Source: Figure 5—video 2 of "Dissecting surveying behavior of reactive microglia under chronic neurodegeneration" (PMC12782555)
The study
The authors infect mice with prions (SSLOW strain, injected intraperitoneally), cut acute slices of cerebral cortex at different disease stages, and film microglia in the slices to learn how they survey neurons during chronic neurodegeneration.

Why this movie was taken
It is one of a set documenting how individual myeloid cells behave around neurons. The slice is from an infected Cx3cr1/EGFP mouse at the early clinical stage (125–128 days after inoculation in this study). EGFP (green) replaces part of Cx3cr1, so it marks myeloid cells, both resident microglia and any infiltrating cells, and these mice lack functional Cx3cr1. Hoechst (blue) stains nuclei; the caption calls them neuronal, but Hoechst itself labels DNA in any cell. Single panel; dashed rectangles 1 and 2 mark cells the authors chose. One frame every 5 min for 3 h, as z-stacks of 10 planes about 2 µm apart, 10X objective. Scale bar 20 µm. No clock is printed; a player bar visible in the picture is not part of the data.

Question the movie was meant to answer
How do the green cells in the rectangles behave in relation to nearby neurons over the recording?

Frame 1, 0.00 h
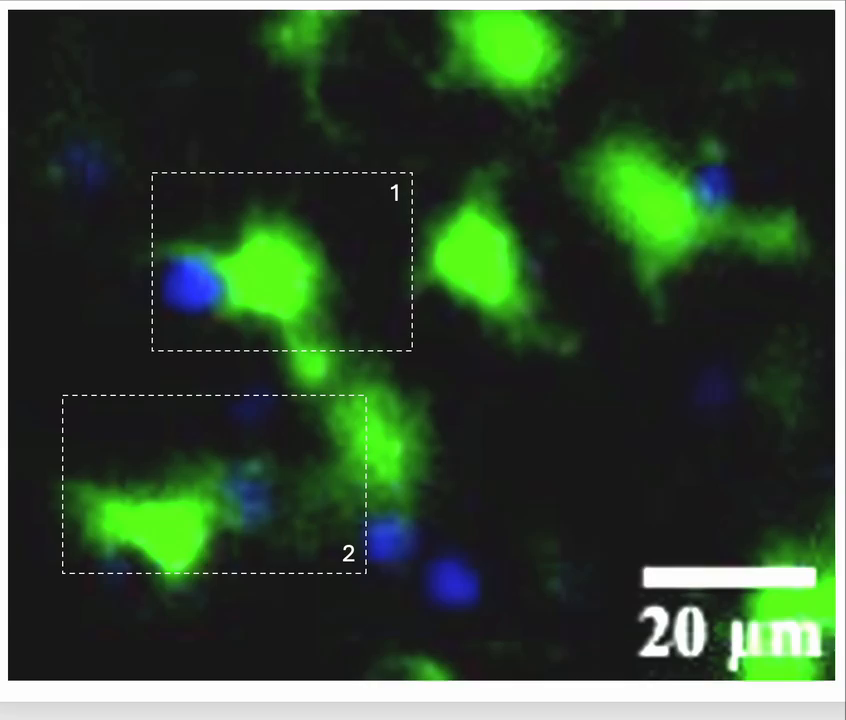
Microglia are the cortex's resident macrophages. In healthy tissue they hold a small soma in place and survey neurons with fine, constantly moving branches, guided by purinergic signals and, partly, by neuronal fractalkine acting on Cx3cr1. These mice lack functional Cx3cr1, so any approach to neurons here must rely on other cues. The movie asks whether prion-driven reactive cells still survey from a fixed position or instead move their whole bodies from neuron to neuron.

The EGFP-positive myeloid cells already look reactive: somata are roughly 10–15 µm across, with a few short, blunt processes, although 10X imaging could miss fine branches. Cell 1 presses against a Hoechst-stained nucleus, and a thin EGFP rim runs along one side of it, suggesting the start of a cup or wrap. From its opposite side, a beaded process runs toward a dimmer EGFP-positive body that reaches another nucleus; whether these are one cell or two is unclear. Cell 2 is wedge-shaped and lies beside a fainter nucleus.

The nucleus at cell 1 is only about 6–7 µm wide, but the other well-stained nuclei here are no larger, so its size does not mark it as a shrunken, dying neuron, nor does it say which cell type it belongs to. One projected frame cannot establish true contact, engulfment or movement.

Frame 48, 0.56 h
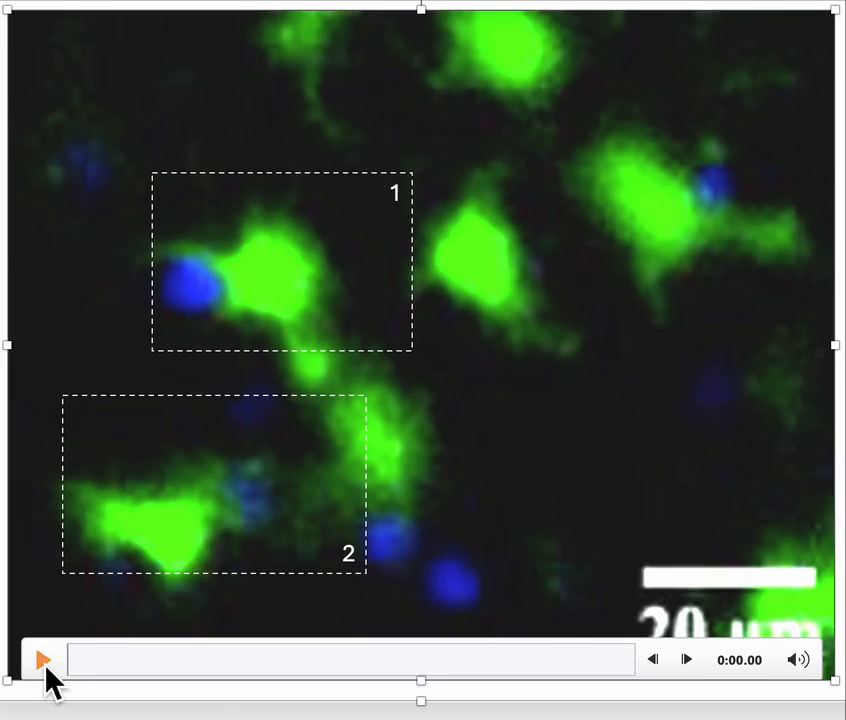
The myeloid cells have not visibly changed, and this stillness probably says nothing about their behaviour. The player's counter still reads 0:00.00, so this appears to be the opening time point held on screen rather than 34 minutes of tissue time.

The biology agrees: even the faint EGFP fringes around cells 1 and 2 repeat exactly. In other brain preparations, microglial processes typically extend or retract at around a micrometre or more per minute, so living cells sampled every 5 min should show at least some change at their edges.

The persisting contact between cell 1 and its Hoechst-stained nucleus, with its thin EGFP rim, is therefore not evidence of a stable attachment or stalled engulfment. Likewise, cell 2 cannot yet be called stationary. Whether these reactive cells stay with one neuron or move between several remains open until the recording advances.

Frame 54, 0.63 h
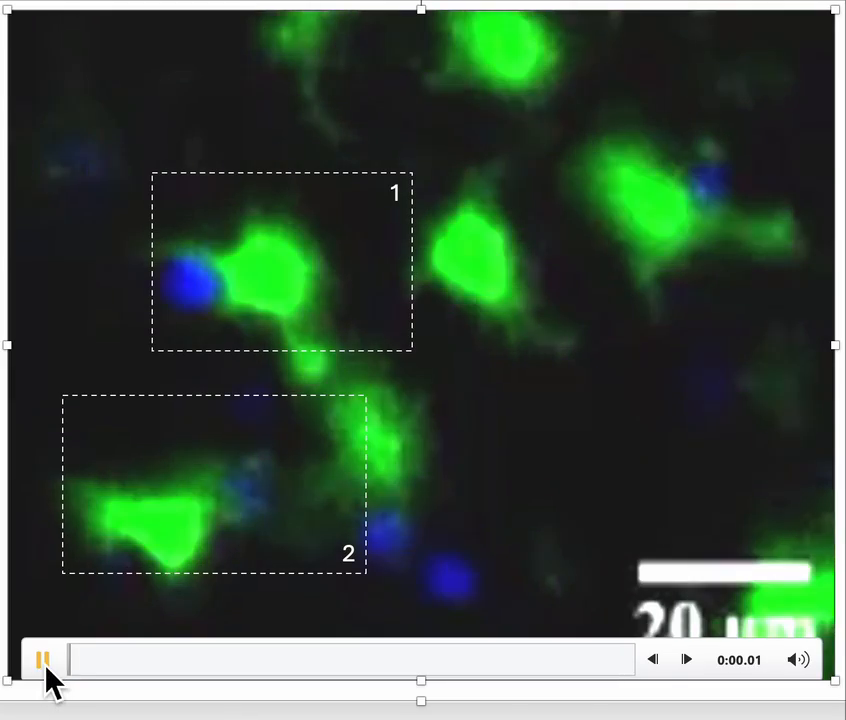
The myeloid cells show no movement that can be credited to them: the player has only just started (counter 0:00.01), so little or no tissue time has passed. Cell 1 still abuts its Hoechst-stained nucleus, its beaded process still runs toward the dimmer EGFP-positive body, and cell 2 keeps its wedge shape beside the faint nucleus.

The slight common displacement is not migration, because the scale bar shifts along with cells and nuclei. The tighter EGFP outlines and fading of weak nuclei also arrive together across the whole field as playback begins, so they reflect a change in rendering rather than process retraction or DNA loss from dying cells.

This view is therefore the better baseline for what follows. If these reactive cells really do move from neuron to neuron, a soma should change position relative to its neighbours and to the Hoechst-stained nuclei; process surveillance alone would reshape the cell's edge while the soma stayed put.

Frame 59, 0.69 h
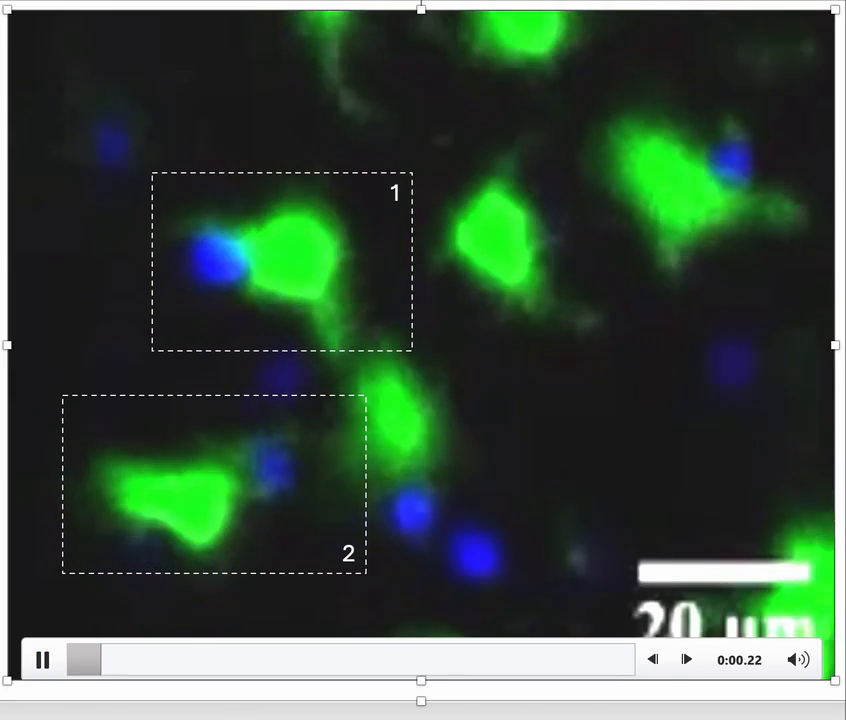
The reactive cells are now remodelling their processes while their somata stay with the same nuclei. The player's progress bar suggests only about 10 min of tissue time, in two steps. Cells and nuclei shift together by roughly 4 µm against a fixed scale bar, so that displacement is slice drift, not migration.

The clearest change is between cell 1 and its dimmer EGFP-positive neighbour. The bead on the process first blurs into a continuous bridge, then the bridge narrows to a faint link as the neighbour becomes a compact, brighter body. EGFP in the link falls by about a third but stays above background, so cell 1 is probably starting to pull the process back through actin-driven retraction rather than having let go; whether these are one cell or two stays open. Nuclei brighten across the field too, so a focus shift may contribute.

Cell 1 keeps its spacing from its nucleus; the stronger EGFP–Hoechst overlap at their border could be a deepening wrap or that same focus change. Cell 2 gains a slightly notched outline but stays beside its nucleus. So far, this looks like local surveying rather than travel between neurons.

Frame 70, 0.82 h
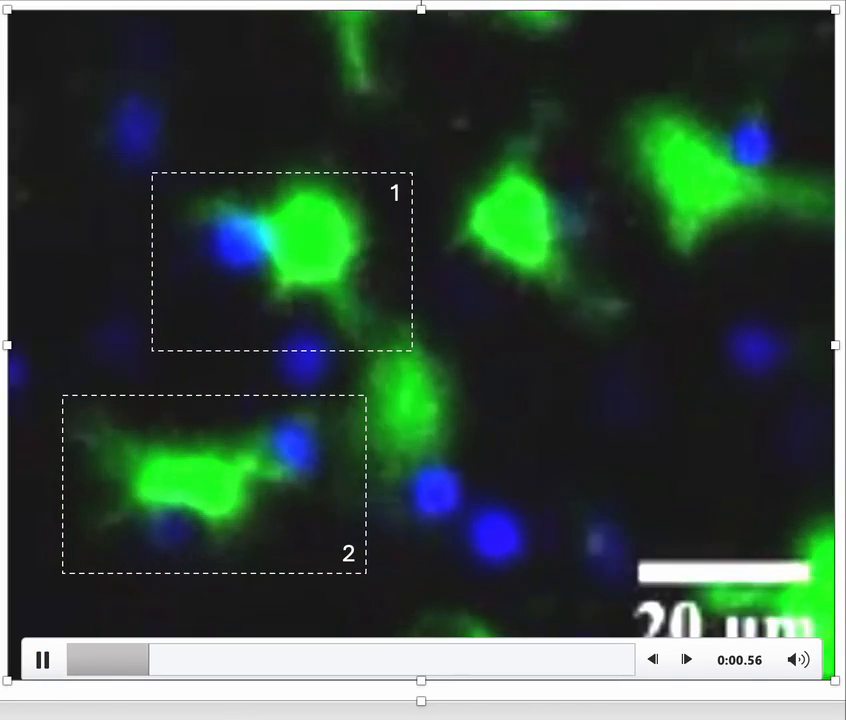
The reactive cells are surveying locally, extending processes over nearby nuclei while their somata hold position; about 15 min of tissue time passes, in three steps. Cell 2 changes most: its wedge-shaped soma flattens, and a faint fringe becomes a narrow process bridging the few micrometres to the adjacent nucleus, clearest in the last step. Its soma moves only about 1 µm once the shared drift of about 3–4 µm is removed, so the cell probably reaches out by actin-driven protrusion rather than crawling. A nucleus now emerging beneath it sits in a notch of its lower edge.

Cell 1 stays against its nucleus and keeps a faint EGFP wisp along that nucleus's outer flank; EGFP overlaps roughly two-fifths of the nucleus in projection. This is consistent with partial envelopment, which is common and rarely completed in fixed prion-infected cortex (PMC11601909), but overlap alone does not prove it. Another myeloid cell, also beside a nucleus, shows a longer, stronger process pointing away from its soma.

Weak nuclei brighten and new ones appear, either because Hoechst is still accumulating or through a focal shift, which could also reveal some of these branches. Cell 1's process toward the neighbour below shortens and blunts while the link between them dims further, which supports gradual retraction, although the neighbour also turns diffuse.

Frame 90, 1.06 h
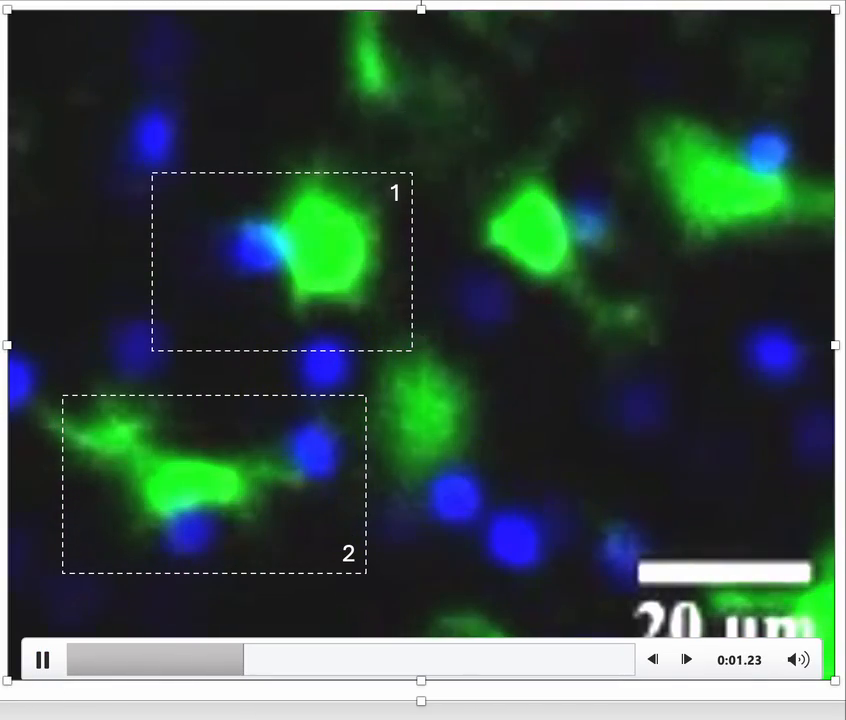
Cell 2 is redirecting its survey by building a major branch on the side away from the nucleus it had bridged, and its soma starts to follow. In about 30 min of tissue time, a faint fringe becomes a process roughly 12 µm long; most of the length appears in the first half, and then a swollen, bright segment forms as its fine tip nears another nucleus. The opposite bridge thins but still reaches its nucleus.

Relative to the nuclei, the soma's bright core shifts about 3 µm toward the new branch and its rear edge pulls back about 4 µm, widening the gap to the bridged nucleus from about 2 to 6 µm. Cytoplasm flowing into the leading process, or contraction of the soma's far side, could explain this; it is not yet migration between neurons. The soma's underside arches over the nucleus below. That could be a shallow cup, since microglial somata rather than pseudopodia surround neurons in prion-infected cortex (PMC11601909), or simple overlap in projection.

Cell 1 keeps its nucleus, but the flanking wisp fades and the overlap stops growing, giving no support for progressive engulfment. Its link to the neighbour disappears, favouring two cells. Many nuclei brighten, so a focus change may contribute to these gains and losses.

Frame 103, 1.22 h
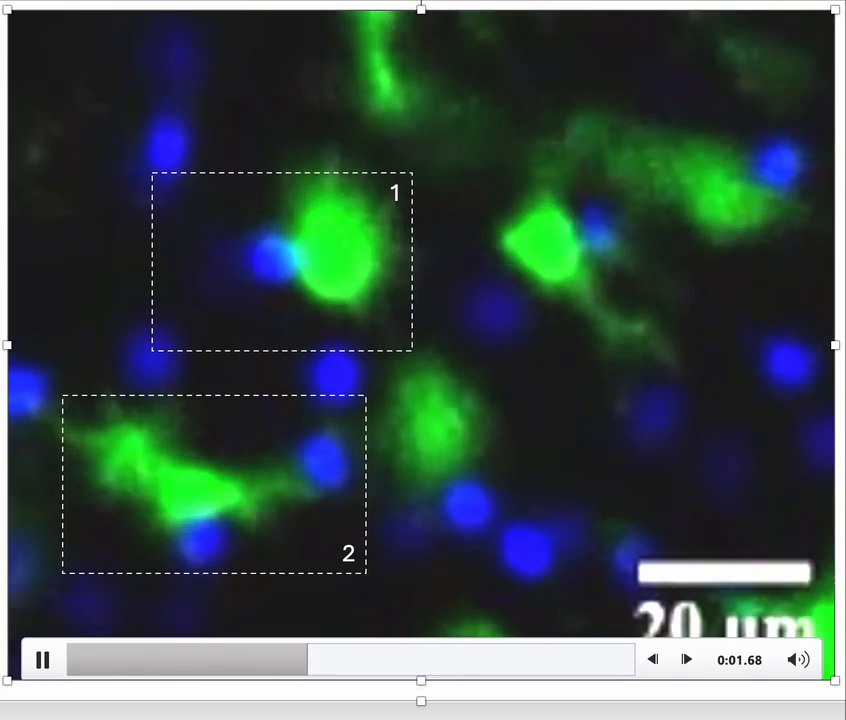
Cell 2 is consolidating its new branch while keeping the old one, so it now reaches two ways rather than switching sides. Over about 20 min (four steps, with 2 µm of shared drift removed), the branch thickens where it joins the soma and the swelling merges with the cell body, probably as cytoplasm moves in. Its fine leading tip now meets, in projection, the edge of the nucleus ahead. The opposite bridge persists, drawn out to about 7 µm as the soma's rear edge recedes by a further 1 µm or so; the bright core's centre moves about 3 µm, mostly because the branch fills. The soma still borders the nucleus below, so the cell appears to touch three nuclei at once.

Cell 1 stays against its nucleus but rounds up, losing its angular lower corners. EGFP–Hoechst overlap shrinks to a narrower contact, again weighing against progressive engulfment.

The largest change is in the unboxed myeloid cell farthest from cell 2. Its outward process fades first, then a broad, dim EGFP arm appears on the opposite side in the last step, while its body dims beside the same nucleus. This could be rapid repolarisation, but the cell moving in depth, or another cell entering focus, is equally possible.

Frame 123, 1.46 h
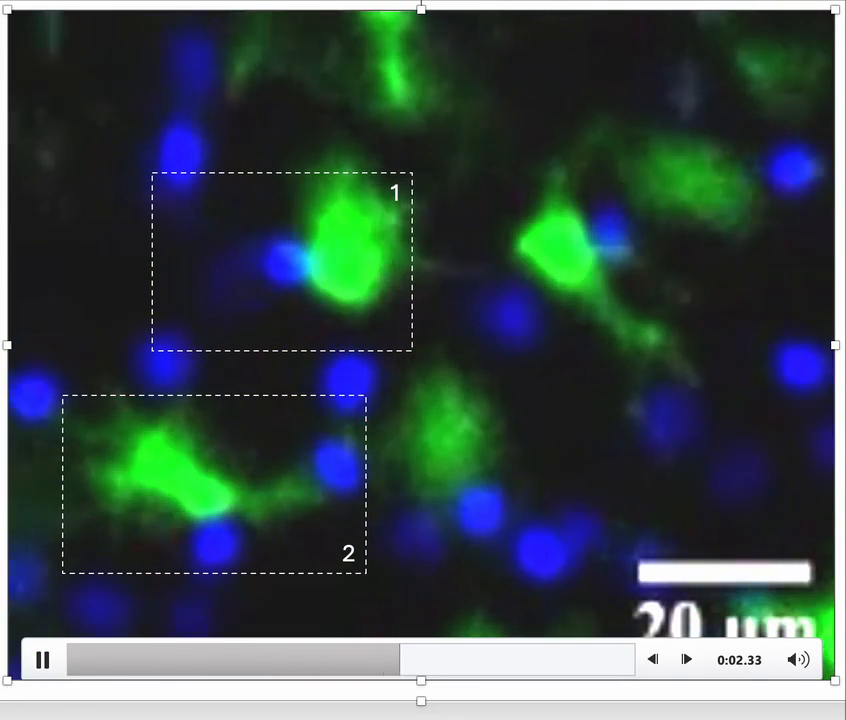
Cell 2 is now pulling its body into the branch it built, so its survey is becoming somal translocation. Over about 30 min (six steps, shared drift removed), the bright soma and swollen branch merge into one oblique body, whose core shifts roughly 2 µm and whose rear edge recedes about 3 µm past the nucleus below, which it still touches. The leading tip does not advance: the filament that had met the nucleus ahead shortens over the later steps, leaving ragged fringes several micrometres short of it. The opposite bridge still reaches its nucleus but is drawn out to nearly 10 µm, like a trailing process. Actomyosin contraction at the rear could pull the body forward even as the front lets go.

Cell 1 remains against its nucleus with similar overlap, so again there is no sign of progressive engulfment.

The unboxed cell farthest from cell 2 appears to leave its nucleus: its body dims and its near margin withdraws roughly 8 µm, opening a clear gap of about 2 µm in the last step. The nucleus stays bright, which favours real movement, though depth loss remains possible. Its "arm" partly belonged to its wedge-shaped neighbour, which briefly shows a thin arched process there.

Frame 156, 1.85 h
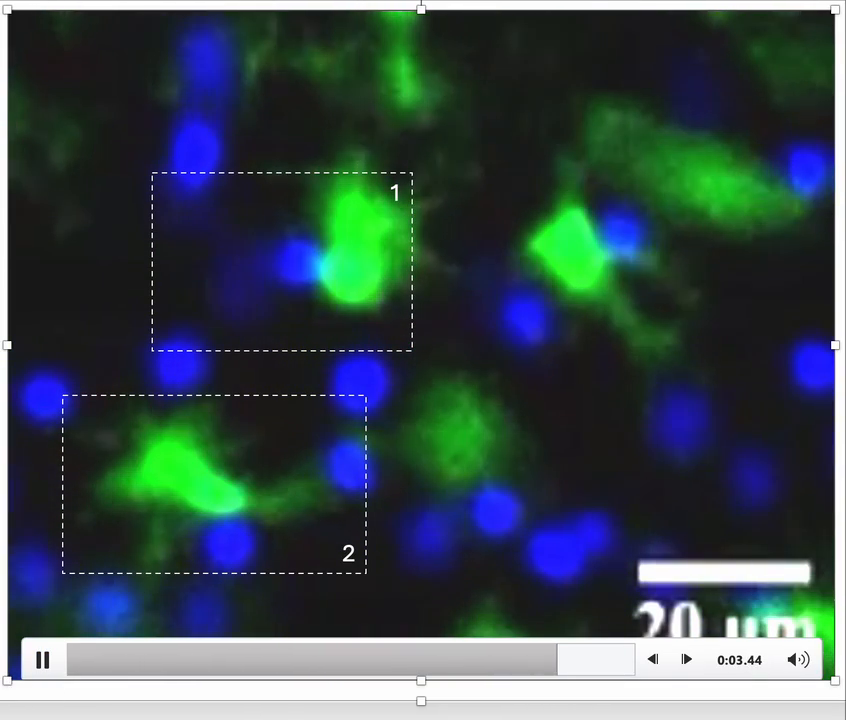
Cell 2 stops translocating and returns to process survey from a held position. Over about 50 min (progress bar), with roughly 1.5 µm of shared drift removed, its soma stays within about 1 µm of the same place and its rear still touches the nucleus below. Its leading fringe breaks into short spikes, a faint new process grows down beside that nucleus, and the opposite bridge brightens briefly, then thins. Probably traction failed to build at the front once its leading filament was gone. The soma does not slide back, so the earlier translocation holds as a real change of position.

Cell 1 narrows and keeps its nucleus. A paler round zone in its lower body could be its own Hoechst-stained nucleus becoming visible, so the overlap there need not mean engulfment.

The unboxed cell farthest from cell 2 reverses its withdrawal: its dim body roughly doubles in length and closes the gap to the nucleus it had left, while its other end extends away. That weakens my reading of departure and suggests repeated contact, though its blur means movement in depth could contribute. Its wedge-shaped neighbour holds its soma beside its nucleus as its long process fades and shortens.

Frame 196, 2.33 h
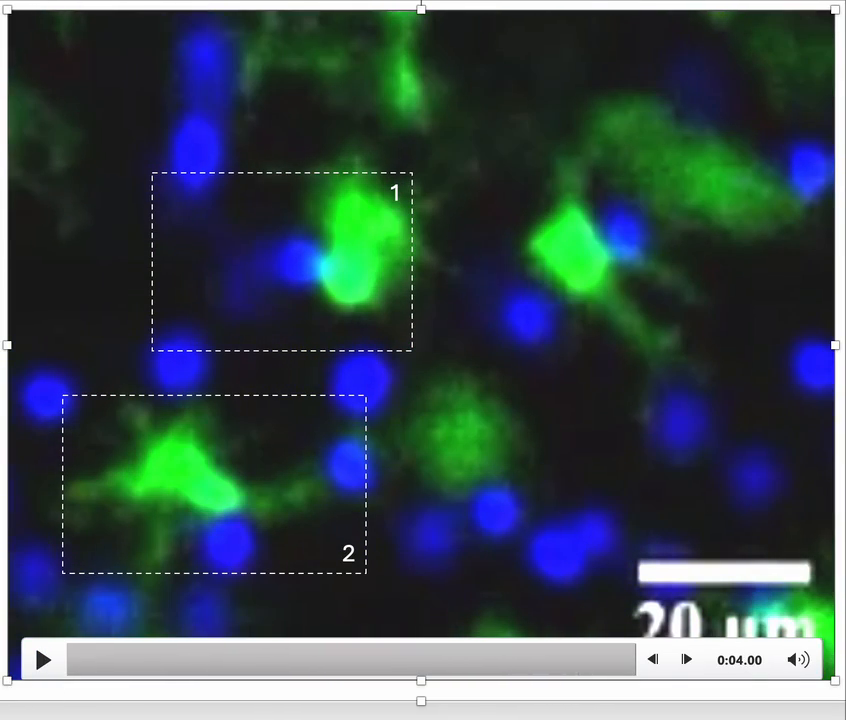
Cell 2 ends the recording searching with its processes rather than travelling. Over the last 20 min or so, its soma stays against the nucleus below, while its blunt leading fringe resolves into a tapered process whose tip gains about 3 µm. The spikes and the process beside that nucleus persist; the opposite bridge stays thin and patchy. Actin-driven growth on one side while another arm thins would let an anchored cell sample several neighbours, supporting the earlier stall.

Cell 1 keeps its nucleus to the end: its upper part shifts and a waist appears, but the overlap does not grow, so this fits lasting proximity without visible engulfment. The wedge-shaped neighbour stays in place as its long process narrows and straightens, and a thin upward process approaches the dim cell, which still lies at or within about 1 µm of its regained nucleus.

Playback then stops, so the later stillness is not tissue time. Over nearly 3 h cell 1 never left its nucleus, whereas cell 2's soma moved about 10 µm, away from the nucleus it first bridged, without settling on a new one. Whether those nuclei are neuronal, and what holds the cells there, remains unresolved.

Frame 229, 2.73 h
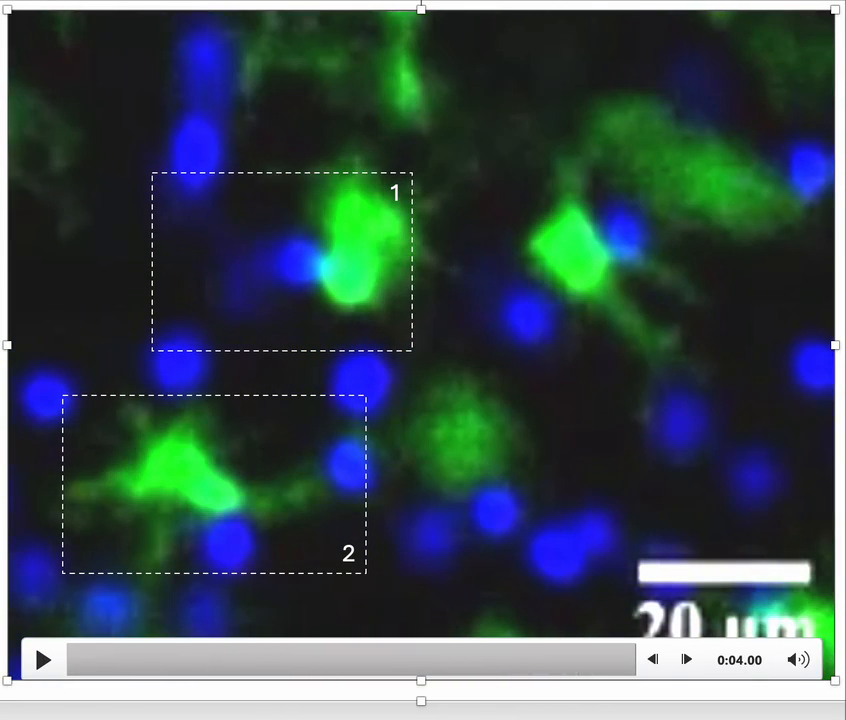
The myeloid cells show no further behaviour here: the player still sits at its end (counter 0:04.00), and cell outlines, fine EGFP fringes and Hoechst-stained nuclei all repeat exactly. This is the last time point held on screen, so it adds nothing to how long cell 1 stayed with its nucleus or how stable cell 2's branches are.

The held view does show two different end states. Cell 1 has few visible processes and borders one nucleus along a narrow EGFP–Hoechst overlap. Cell 2 keeps its soma against one nucleus while slender arms reach out on both sides, one of them toward a second nucleus. Reactive cells in the same tissue can therefore pair closely with one neighbour or sample several, perhaps depending on local signals from those neighbours. A 10X projection cannot show that membranes touch.

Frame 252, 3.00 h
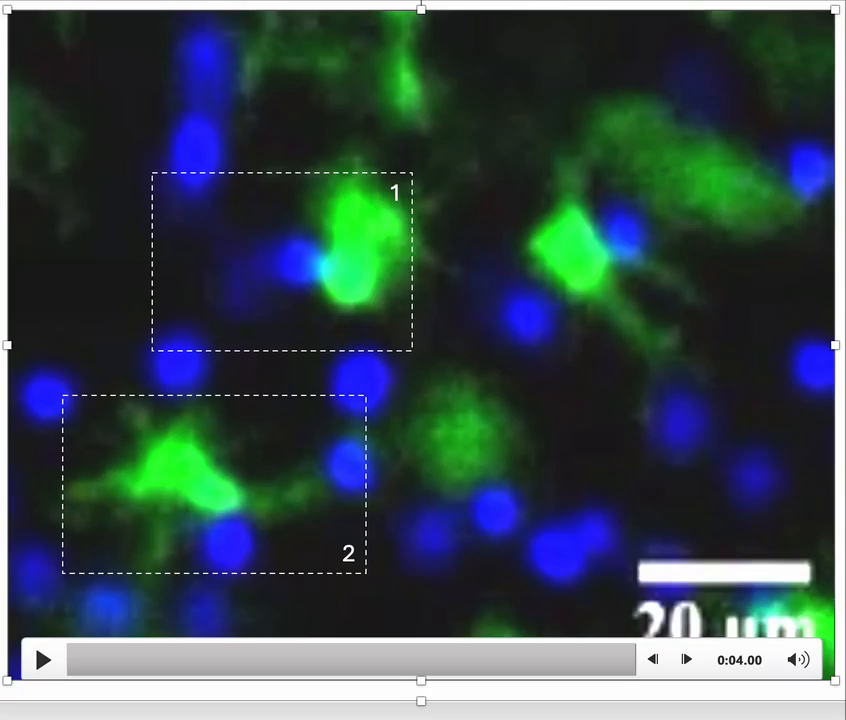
The myeloid cells do nothing new here: the last time point is still held on screen (counter 0:04.00), with cell bodies, faint EGFP fringes and Hoechst-stained nuclei all unchanged, so no tissue time passes.

Taken as a whole, the recording shows the boxed cells dealing with nearby nuclei in different ways. Cell 1 stayed next to one nucleus, overlapping part of it without progressive engulfment. Cell 2 rebuilt its processes and shifted its soma about 10 µm across the nucleus below, away from the one it first bridged, but did not clearly settle on a new one. The pale zones in both cells may contain the cells' own Hoechst-stained nuclei; EGFP-positive somata in the study's uninfected slice also gain Hoechst signal as filming proceeds. Not all EGFP–Hoechst overlap therefore need involve a neighbour.

Local cues or adhesion probably hold cell 1, and later cell 2, while actin remodels the processes. Because all the animals here lack functional Cx3cr1, fractalkine signalling through that receptor cannot be what holds them. Showing that the partners are neurons, and that membranes touch, would need a neuronal marker and higher resolution.

